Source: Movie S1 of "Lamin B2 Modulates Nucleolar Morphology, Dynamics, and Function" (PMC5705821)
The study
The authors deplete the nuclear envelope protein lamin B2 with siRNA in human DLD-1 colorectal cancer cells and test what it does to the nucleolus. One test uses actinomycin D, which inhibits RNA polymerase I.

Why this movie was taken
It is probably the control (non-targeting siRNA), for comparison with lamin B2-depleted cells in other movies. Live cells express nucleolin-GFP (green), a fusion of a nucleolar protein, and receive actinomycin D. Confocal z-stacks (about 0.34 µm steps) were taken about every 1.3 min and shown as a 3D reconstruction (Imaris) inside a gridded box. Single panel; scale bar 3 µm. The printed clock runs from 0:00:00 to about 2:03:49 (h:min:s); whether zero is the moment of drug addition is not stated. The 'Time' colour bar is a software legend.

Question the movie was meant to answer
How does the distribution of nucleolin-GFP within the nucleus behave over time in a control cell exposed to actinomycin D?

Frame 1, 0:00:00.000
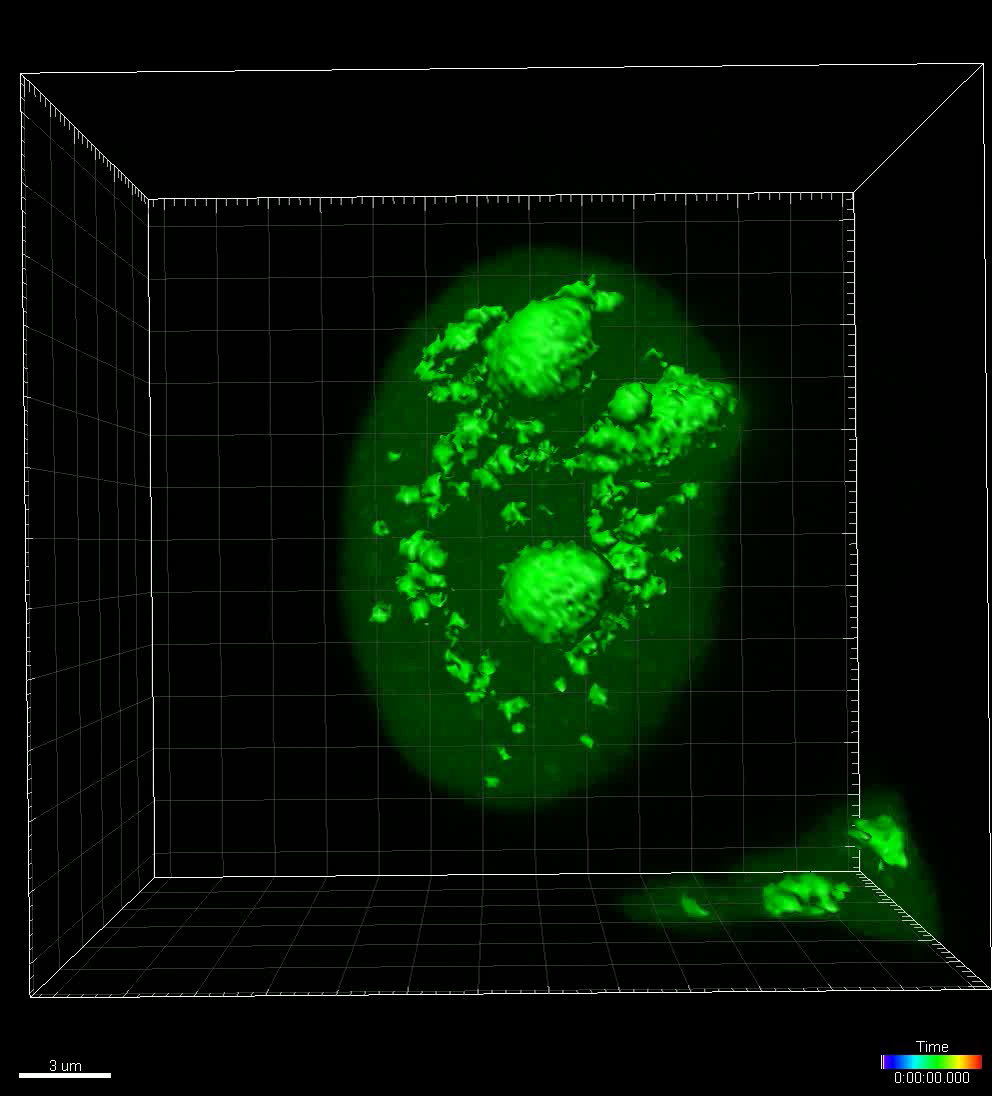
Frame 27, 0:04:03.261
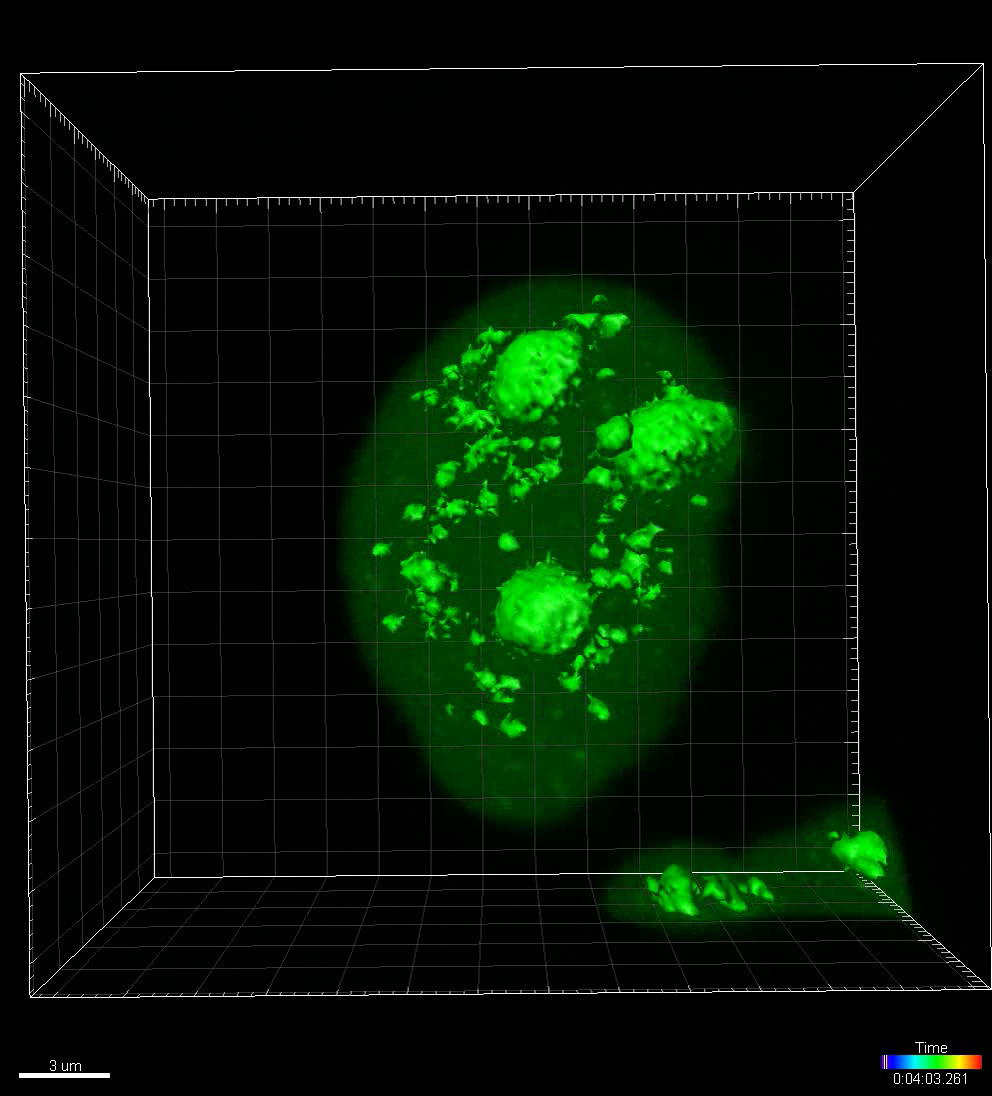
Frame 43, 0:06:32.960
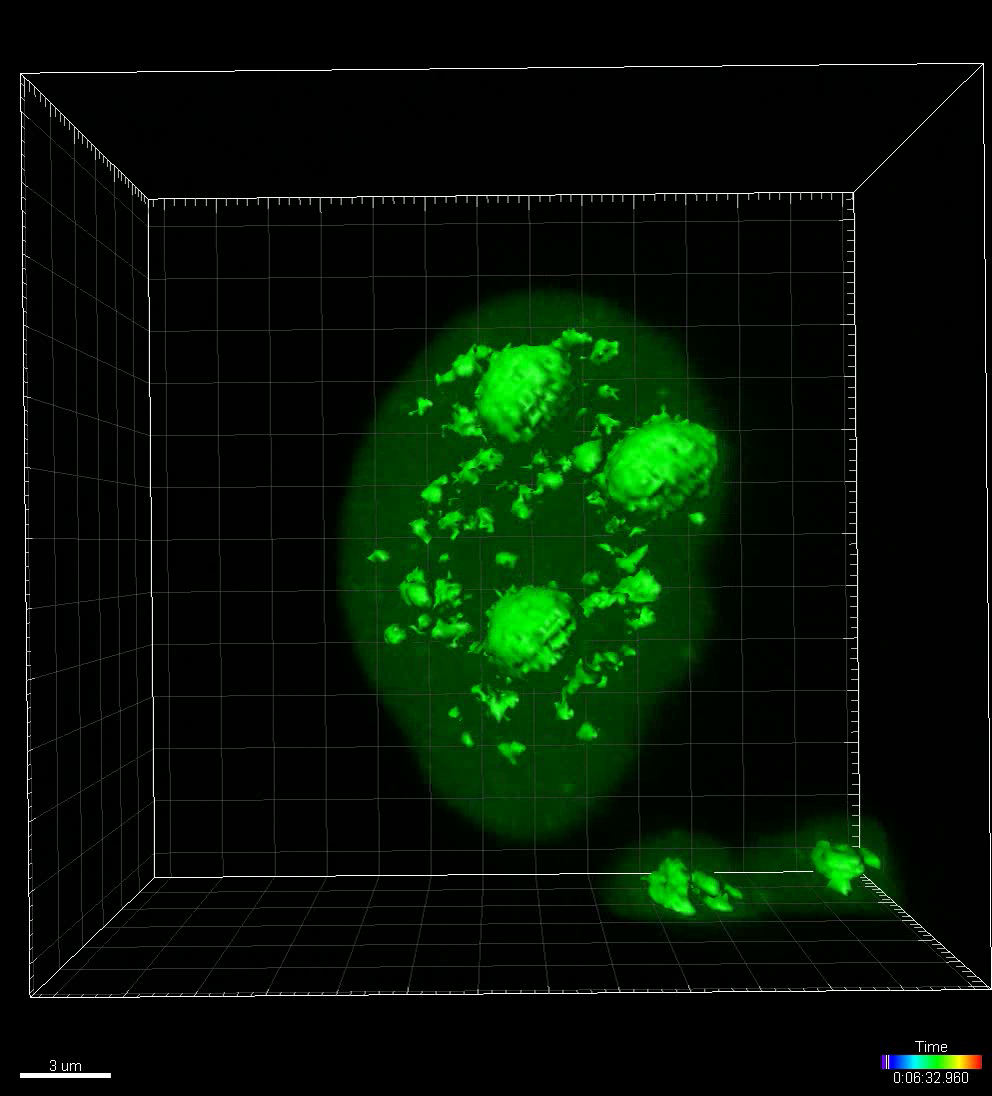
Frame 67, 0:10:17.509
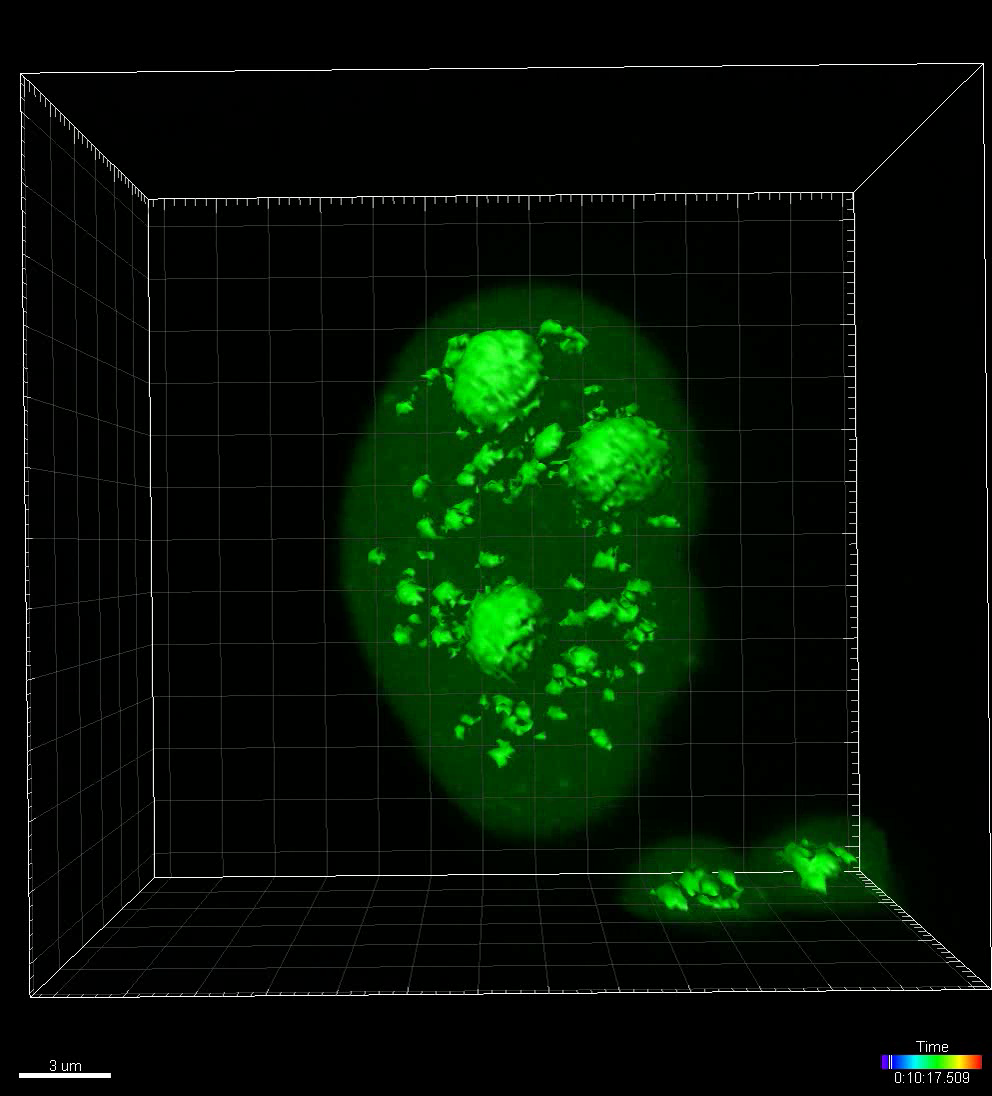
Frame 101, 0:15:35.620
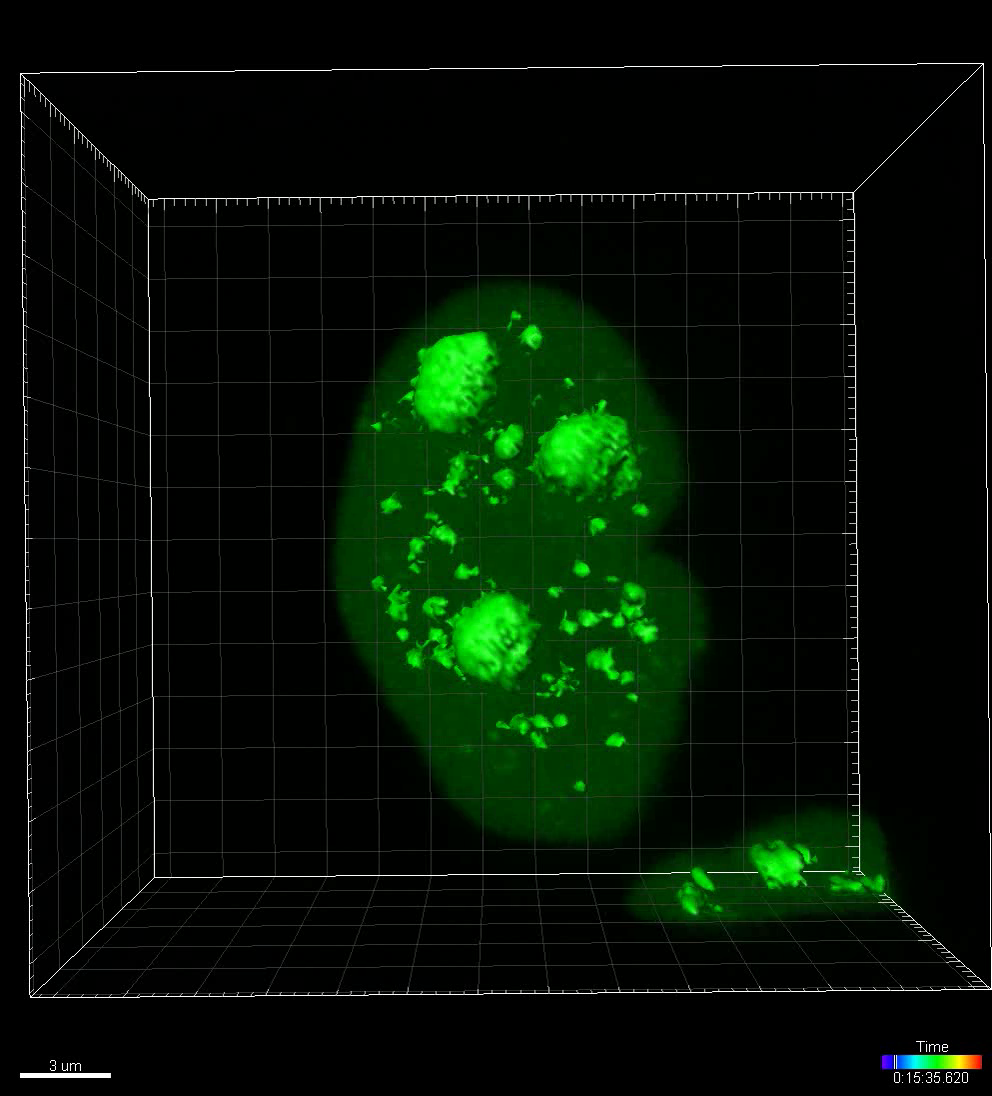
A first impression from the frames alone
Extranucleolar nucleolin foci are lost early under actinomycin D, the opposite of speckle build-up. Seen: about 45 ragged foci and strings at clock zero become sparse grains by 0:35. Earlier notes estimate that about three quarters of the bright area is lost while the nucleoplasm dims by only about 8%. Known from the study: DLD-1 cells fixed after 4 h in low-dose drug show nucleolin-GFP speckles. Here the speckles are densest at the start and then disappear. Inference: they may be a transient early stress response that resolves, a pre-existing state (handling, overexpression) that the drug removes, or the first of two waves. A fixed 4 h time point would miss such kinetics. Uniform bleaching alone fits poorly, but a surface threshold could exaggerate the loss of weakly enriched sites.

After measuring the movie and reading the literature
Published decline of nucleolin clumps, misread as early
In this one control cell the clumps of a nucleolar protein outside the nucleoli shrink and mostly vanish, but the movie starts about an hour after the drug was added, so this is the late fading that the paper itself shows and plots, not an early loss.

First, what could not be tested: there are no raw stacks, no vehicle-treated live cell, no bleaching control and no frames before 61 min or at 4 h. The result below concerns one nucleus.

When RNA polymerase I is blocked, nucleolar proteins leave the nucleolus. In this control DLD-1 cell, nucleolin-GFP lies in three nucleoli and in ragged clumps between them. The first reader saw the clumps disappear and suggested an early loss, opposite to the speckles seen in cells fixed after 4 h.

The loss is visible. With nucleoli masked, bright area falls from 20,380 to 5,581 pixels between frames 1 and 225, or 73%. Object number first rises from 39 to 51, then falls to 28. The nucleoplasm dims by 8-11%. With a threshold scaled to the nucleoplasm the area still falls by 67%, so display dimming probably explains little of the early loss. The test is approximate because surface rendering is not linear. An earlier measure, in a region that changed size, showed no loss of weak spots.

Late in the movie the display matters more. At frames 601-701, 11-14 objects pass a relative threshold while two pass the fixed one. My attempt to follow single foci into dim remnants failed its own control. Axial drift is not excluded: the neighbouring nucleus loses its foci too, but it is leaving the volume. In 2 of 2 lamin B2-depleted movies the bright area changes little, +15% and -24%, though these dim less and are not matched bleaching controls.

The interpretation fails on timing. All 6 control panels of Figure 6A show this cell, labelled 61.28 to 146.15 min after actinomycin D. Their intervals match the movie clock to within 0.05 min in 5 of 5 comparisons. Clock zero is therefore about 61 min after the drug. The paper reports that aggregates rise from about 40 min, peak at about 1 h and decline in controls until hardly detectable after about 2 h, and Figure 6B plots it. The finding is the intended result of the movie.

The cause and the destination of the protein are untested here. A tension remains between about 54% of fixed control cells with aggregates at 4 h and live counts near the floor by 3 h; cell variation, antibody versus GFP and detection limits are simpler than a second wave, but this is inference.

The nearest other paper opened, PMC6165600, shows such speckles at 4 h without a time course in the passages read. Little is left as new.

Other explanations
1) Bleaching plus a fixed display threshold as the main cause up to frame 225 (about 10%): against, -8 to -11% nucleoplasm v -73% area, -67% with a scaled threshold; for, a check, and the non-linear rendering. Seen as a contributor to the late 'disappearance' after about 1:15 of clock time. 2) Axial drift out of the volume as the main cause (about 10%): for, the neighbour fades, dim crescents appear beside nucleoli, and the masked core area falls from 27,170 px at frame 67 to 21,656 at frame 225; against, foci vanish across the nucleus while all three nucleoli stay visible. No z data, so not excluded. 3) Pre-existing foci from overexpression or handling that the drug removes (about 4%): against, vehicle-treated cells keep nucleolin in nucleoli (Fig 5A) and Fig 6B counts rise to about 60 min under drug; for, NCL-GFP overexpression itself disturbs nucleoli (Fig 5F) and this cell is not shown before 61 min. 4) First of two waves with a return by 4 h (about 5%): fixed controls show aggregates in about 54% of cells at 4 h (Fig 5B) while live counts are near the floor by 160-180 min (Fig 6B); cell variation, antibody v GFP and detection limits are simpler, all untested. 5) Early response just after drug addition: contradicted by 6 of 6 figure time labels.

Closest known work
PMC5705821 (opened): same cell, same decline, with the correct time base; what is left as new is only that object area falls before number and that weak spots remain below the display threshold, both minor. PMC6165600 (opened, passages): nucleolin speckles in NCL-GFP DLD-1 cells imaged after 4 h of 0.05 ug/ml Act D; no time course in the passages read. PMC8131322 (opened, passages): NPM1 relocalization with ActD as control, no nucleolin aggregates in those passages. PMC8347349 and PMC5133708: search hits only, not opened.

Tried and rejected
First segmentation returned no output, replaced; syntax error in a check. Spot ratios in a changing region disagreed with the loss and were replaced by nucleolar-core masking; the disagreement is kept in the details. Tracking of single foci to look for remnants failed its own control. The neighbour nucleus was tried as a second cell and rejected. A suspicion that the Fig 6A '180.00 min' panel was Movie S3's looped first frame was dropped: the foci do not match clearly at figure resolution. Literature searches found no other time course of nucleolin aggregates under this drug.

